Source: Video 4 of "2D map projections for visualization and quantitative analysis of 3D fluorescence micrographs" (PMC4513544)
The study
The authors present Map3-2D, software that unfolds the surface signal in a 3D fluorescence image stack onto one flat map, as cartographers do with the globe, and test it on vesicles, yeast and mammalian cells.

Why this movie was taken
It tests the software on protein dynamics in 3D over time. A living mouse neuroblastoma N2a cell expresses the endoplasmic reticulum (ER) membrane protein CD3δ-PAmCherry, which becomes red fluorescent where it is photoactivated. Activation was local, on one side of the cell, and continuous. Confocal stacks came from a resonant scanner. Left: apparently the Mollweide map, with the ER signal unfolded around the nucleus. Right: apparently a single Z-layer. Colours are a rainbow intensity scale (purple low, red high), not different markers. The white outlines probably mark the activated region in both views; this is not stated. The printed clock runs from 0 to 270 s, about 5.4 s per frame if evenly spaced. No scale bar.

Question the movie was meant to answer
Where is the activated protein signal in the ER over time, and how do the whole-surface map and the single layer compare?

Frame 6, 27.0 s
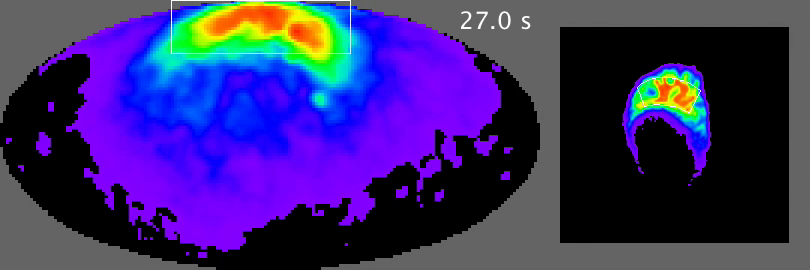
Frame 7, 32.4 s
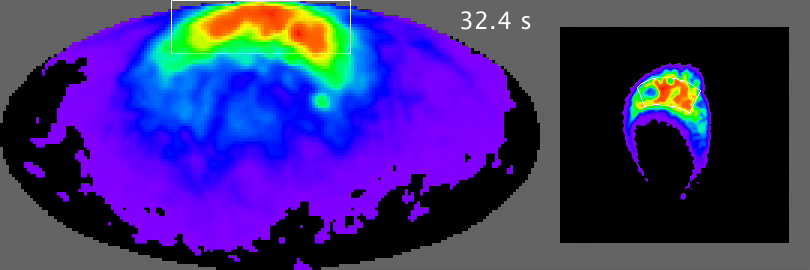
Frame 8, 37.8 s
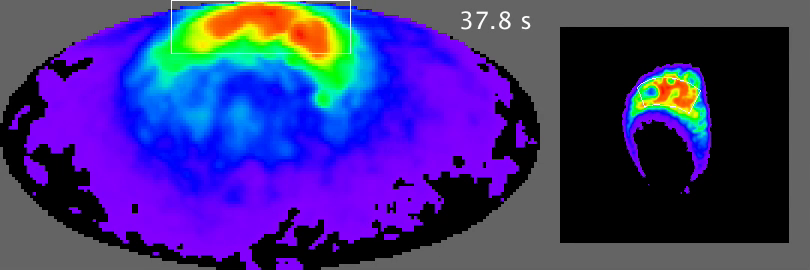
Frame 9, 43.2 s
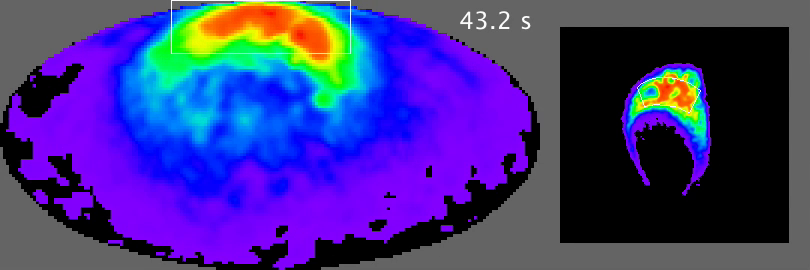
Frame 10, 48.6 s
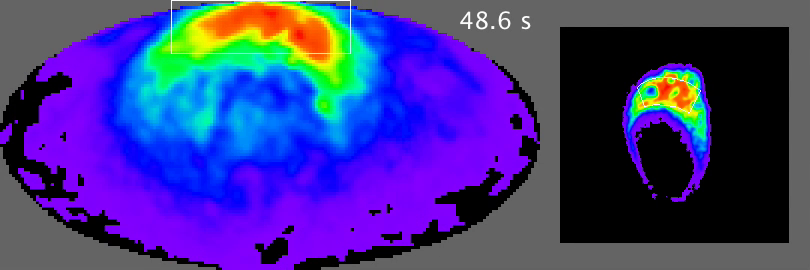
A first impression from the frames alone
A spot outside the activated region accumulates CD3δ and keeps it longer than most of the source. Seen: a compact patch is faintly visible by about 11 s, brightens until about 150-180 s and then loses little. Late in the movie it is brighter than much of the activated region. Established: misfolded or orphan ER proteins degraded by ERAD can concentrate in a juxtanuclear ER quality-control compartment, and CD3δ without its partners is an ERAD substrate. Inference: the patch could be such a compartment or another retention site, not just dense ER. Local ER density is still the simplest explanation, because dense membrane also looks bright. The slow loss would also fit slow exchange with surrounding ER.

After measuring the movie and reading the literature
Bright ER spot follows its surroundings, not trapping
In the one cell filmed, a small bright spot beneath the nucleus fills with the activated ER protein almost in step with the membrane around it and fades no detectably slower, which fits a denser piece of ER better than a slow trap, and the authors had already circled and plotted it.

What is missing comes first: this is one spot in one cell, without a total-ER marker or bleaching of the spot. Its composition cannot be settled.

In this neuroblastoma cell an ER membrane protein is switched on continuously at the back and spreads. The first reader saw a compact patch outside the activated zone that brightens for about 160 s and then hardly fades, and asked whether it holds the protein.

The patch is real, followed in 49 of 49 frames. It peaks at about 167 s, keeps 93% of its peak, and finally outshines 93% of the activated box. By the paper's key it lies under the nucleus, not on its front.

A slow trap should lag behind its surroundings and stand out increasingly. The patch reaches half its peak at 37.1 s, the surrounding ER ring at 37.9 s. An exchange model finds no lag, at most 3 s, less than one frame; the same model finds 30 s between source and ring. Contrast with the ring is 1.70-1.84 after the first frames, whereas a patch in the FLIP movie that keeps its signal goes from 1.36 to 8.4. Any slow retained part is estimated at 5-8% of the spot, with intervals that include zero and end near 20%.

Some measurements lean the other way. The patch declines more slowly than the ring in point estimate (-0.071 against -0.119 %/s), but the intervals overlap, the trend in their ratio includes zero, and 28% of nearby sites decline as slowly. Contrast rises 9% late. It is also high early, 2.25, which may mean stray activation or poor decoding of dim colours. The fit leaves structured residuals.

'Longer than the source' mainly reflects the source: its left part falls to 61% of peak, while ring, ridge and whole map keep 85-87%. Exhausted dark protein and repeated exposure are likely causes, untested.

The map is a maximum-intensity projection, which flatters a narrow bright core. The authors circled this spot as 'Selected ROI' and plotted it from the original stack: at 124 s about 47, with the whole ER about 50. They neither discuss it nor plot later times.

Dense or thick ER in fast exchange is the best account (about 80%, inferred). Enrichment exchanging within seconds would look the same; a quality-control compartment is not shown. Faster arrival in dense, well-connected ER is already reported in COS7 cells (PMC10432226). Only the late phase of this one spot is additional, so interest is low.

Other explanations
1. Slow retention site or ER quality-control compartment as the main cause: about 6%. For: slower point estimate of decline, +9% late contrast. Against: no lag, retained fraction not distinguishable from zero and at most about 20%, contrast highest at the start. No compartment marker. 
2. Fast-exchanging enrichment (binding or confinement exchanging within seconds): about 8%; kinetically the same as density here. 
3. Stray direct activation as main cause: about 4%. For: early contrast 2.25-2.85 and positive early residuals. Against: half-rise 37 s, not the source's 11-15 s; dim values are poorly decoded. A minor contribution is possible. 
4. Display artefact alone: about 2%. The maximum projection inflates prominence, but a stable feature in 49 frames needs a real bright object.

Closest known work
Nearest: PMC4513544 (source, opened): same spot, same cell, intensity plotted to 124 s. Left as new: only its decline to 270 s and the comparison with neighbouring ER, which shows nothing unusual beyond doubt. 
PMC10432226 (opened, passages): photoactivated ER membrane proteins spread non-uniformly and dense, well-connected regions receive more signal faster. Same principle; differs in COS7 peripheral ER, single activation, separate ER marker. 
PMC8430881 (opened; no match for FRAP, photobleaching, exchange or photoactivation): abstract describes dynamic stacked smooth ER bodies, one possible form of dense ER. 
PMC3893532 (not opened): abstract describes mutant VAPB inclusions as an ER quality-control compartment; different protein. Searches in checks returned no CD3 delta photoactivation retention study.

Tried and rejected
Slow exchange with the ring (best lag zero, bound 3 s; control finds 30 s). Ring plus slow retained part (5-8%, intervals include zero). Slower late decline than ring (slower in estimate, ratio trend includes zero). Source-like timing from stray activation. Repeated frames and saturation. Unmirrored orientation (less likely, not excluded). Seeing the spot in the single layer: not possible, as it appears to lie below it (inference). S3 as control: not comparable.

